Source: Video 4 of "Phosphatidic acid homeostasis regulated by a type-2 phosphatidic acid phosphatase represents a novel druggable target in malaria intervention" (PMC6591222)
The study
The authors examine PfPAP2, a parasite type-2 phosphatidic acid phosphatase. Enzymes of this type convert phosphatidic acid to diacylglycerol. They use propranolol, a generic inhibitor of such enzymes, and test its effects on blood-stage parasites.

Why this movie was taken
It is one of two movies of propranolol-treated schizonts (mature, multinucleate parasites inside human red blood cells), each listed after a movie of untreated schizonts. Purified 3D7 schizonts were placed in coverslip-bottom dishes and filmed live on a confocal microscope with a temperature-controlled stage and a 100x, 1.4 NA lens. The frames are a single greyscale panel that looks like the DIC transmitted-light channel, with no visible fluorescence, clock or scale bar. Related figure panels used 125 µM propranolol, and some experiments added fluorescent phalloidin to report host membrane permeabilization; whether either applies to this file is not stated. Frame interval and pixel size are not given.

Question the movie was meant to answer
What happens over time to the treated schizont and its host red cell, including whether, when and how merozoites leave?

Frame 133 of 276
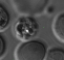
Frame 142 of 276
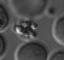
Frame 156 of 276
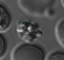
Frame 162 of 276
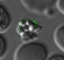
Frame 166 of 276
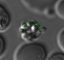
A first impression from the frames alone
Host opening and merozoite release are split into two abrupt events about 80 frames apart. Seen: the host rim fades and merozoites become sharp at frames 132-134, but they remain inside a rounded, moving envelope until frames 211-213, when they spread within a few frames. Established: vacuole rupture, host permeabilization and skeleton cleavage are separable steps, and membranes normally scatter merozoites fast at rupture. Inference: the drug, or this cell's own defect, may allow permeabilization while stalling skeleton breakdown or membrane curling. That differs from a simple block of egress. The frame interval is unknown and this is one cell.

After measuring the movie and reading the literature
Host cell opens, then merozoites escape 80 frames later
In one filmed drug-treated cell, the infected red cell abruptly opens and about 80 frames (roughly 80 seconds) later releases its parasites; the paper's own figure already shows this same cell, and without an untreated cell that releases parasites there is no evidence that the drug caused a delay.

A malaria schizont leaves its red cell in steps: the vacuole around the merozoites ruptures, the host membrane becomes leaky, and the host skeleton and membrane then give way. Does this propranolol-treated cell pause abnormally between leakage and release? The test that would decide it, the same gap in untreated cells under the same imaging, could not be run: the one untreated movie opened shows no egress in 16 sampled frames, and the others were unavailable. Everything below concerns one cell.

Both events are real. At frame 132 merozoites become visible inside a still-refractile host; by 133-134 the rim is gone. Internal texture roughly doubles by 133, while motion elsewhere is unchanged, arguing against a splice or focus jump. The second event runs from rim deformation at 206-209 to dispersal at 212-213. The gap is 81 frames.

The interval is not idle. Green label is detected at the host rim from about 150-156, climbs to 200-208 and vanishes by 213. The outline is tight and lobed, not a smooth ball. Dispersal is incomplete: a clump remains to the end.

The paper's Fig. 4a shows this same cell, transposed, with fluorescent phalloidin and times (checks against 18, matched by eye). Frames 132 and 213 match the 0 and 85 s panels, so a frame is about one second. The clock is only approximate: '0 s' and '32 s' match consecutive frames, across which background motion is that of one frame, not thirty-two, and '77 s' and '85 s' are also consecutive.

Published times point both ways. Untreated parasites average 369 s or 446 s from vacuole rupture to release, so 80 s is no stall by that measure. It is in fact several-fold shorter, so I cannot call this cell typical either; event 1 may not be the moment of vacuole rupture. Calcium-entry imaging puts poration only 1-11 s before egress, and by that measure 80 s is long. The look of event 1, sudden loss of contrast with mobile merozoites, fits vacuole rupture with coincident poration, although label is detected some 20 frames later here, perhaps because of display thresholding.

I therefore favour ordinary two-step egress at about 65%. A drug stall, a drug acceleration, an effect of phalloidin and a defect of this cell each remain untested at under 10%. Agents that separate poration from rupture are already known, heparin among them. The authors state that egress follows permeabilization and print this sequence; in the passages I read, they do not discuss the interval. What is seen is ordinary and already displayed; the proposed cause is not supported.

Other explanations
1. Propranolol/PA rise stalls skeleton breakdown or curling (first reader). FOR: poration-to-egress of seconds in calcium-entry imaging. AGAINST: minutes in vacuole-marker imaging; paper reports about two-fold more egress on treatment. Untested, 1 cell. About 8%.
2. Propranolol instead shortens the vacuole-rupture-to-release step. FOR: about 80 s against means of 369-446 s. AGAINST: different landmarks (DIC against vacuole fluorescence), laboratory and inducer; 1 cell. About 7%.
3. Phalloidin (stated 100 uM) stabilises host actin and prolongs the stage. FOR: rim labelled for about 55 frames before it breaks. AGAINST: no phalloidin-free comparison; inference only. About 8%.
4. Defect of this one cell (as in SERA5 or LCAT loss). FOR: clump persists to frame 276. AGAINST: the clump follows rupture and does not explain the gap. About 7%.
5. Splice, duplicates, focus, or a badly wrong clock. FOR: figure labels are non-linear. AGAINST: no duplicates, normal background motion across event 1. About 5%.

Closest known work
Nearest opened: PMC6591222 (source) itself: same cell, same order in Fig. 4a. Left as new: only the frame count of the gap (81) and the label ramp, in 1 cell.
Nearest outside: PMC5500368 (opened, passages; SERA5): phalloidin entry coincides with vacuole rupture, seen in DIC as loss of contrast and mobile merozoites, before host rupture. Same two steps; differs: genetic knockout, E64 in that assay, no propranolol.
PMC11731718 (opened, passages; PP1): natural vacuole rupture to release 369 +/- 27 s. Same interval in kind; fluorescent landmarks.
PMC13183284 (opened, passages): 446 +/- 25 s, n = 74, at 30 s imaging. Same in kind.
PMC3564835 (opened, passages): calcium-entry poration 0.98-10.63 s before egress; evidence the other way.
PMC10325081 (opened, passages; LCAT): loss delays the steps and leaves clumps.
PMC5612957 (opened, passages; heparin): porated, phalloidin-positive but unruptured clusters, so uncoupling by an agent is already known.
PMC4608996 (opened, passages; MSP1-spectrin): impaired MSP1 processing delays egress.
PMC5380091 and PMC6368063: requested, not in the open collection, not read.

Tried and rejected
Splice or frozen frames: no duplicates; background motion normal across event 1. Uniform clock from figure labels: rejected as non-linear; only the end-to-end span (85 s/81 frames) and 73-75 s (frames 209-211) agree at about 1 s per frame. Texture-thresholded area: contaminated by neighbours, no clean step at event 2. Control comparison: no egress in 16 sampled untreated frames. MOESM3/MOESM4 not available. Figure pixels could not be read by script, so panel-to-frame matching is by eye. No tool calls remain for a further test.

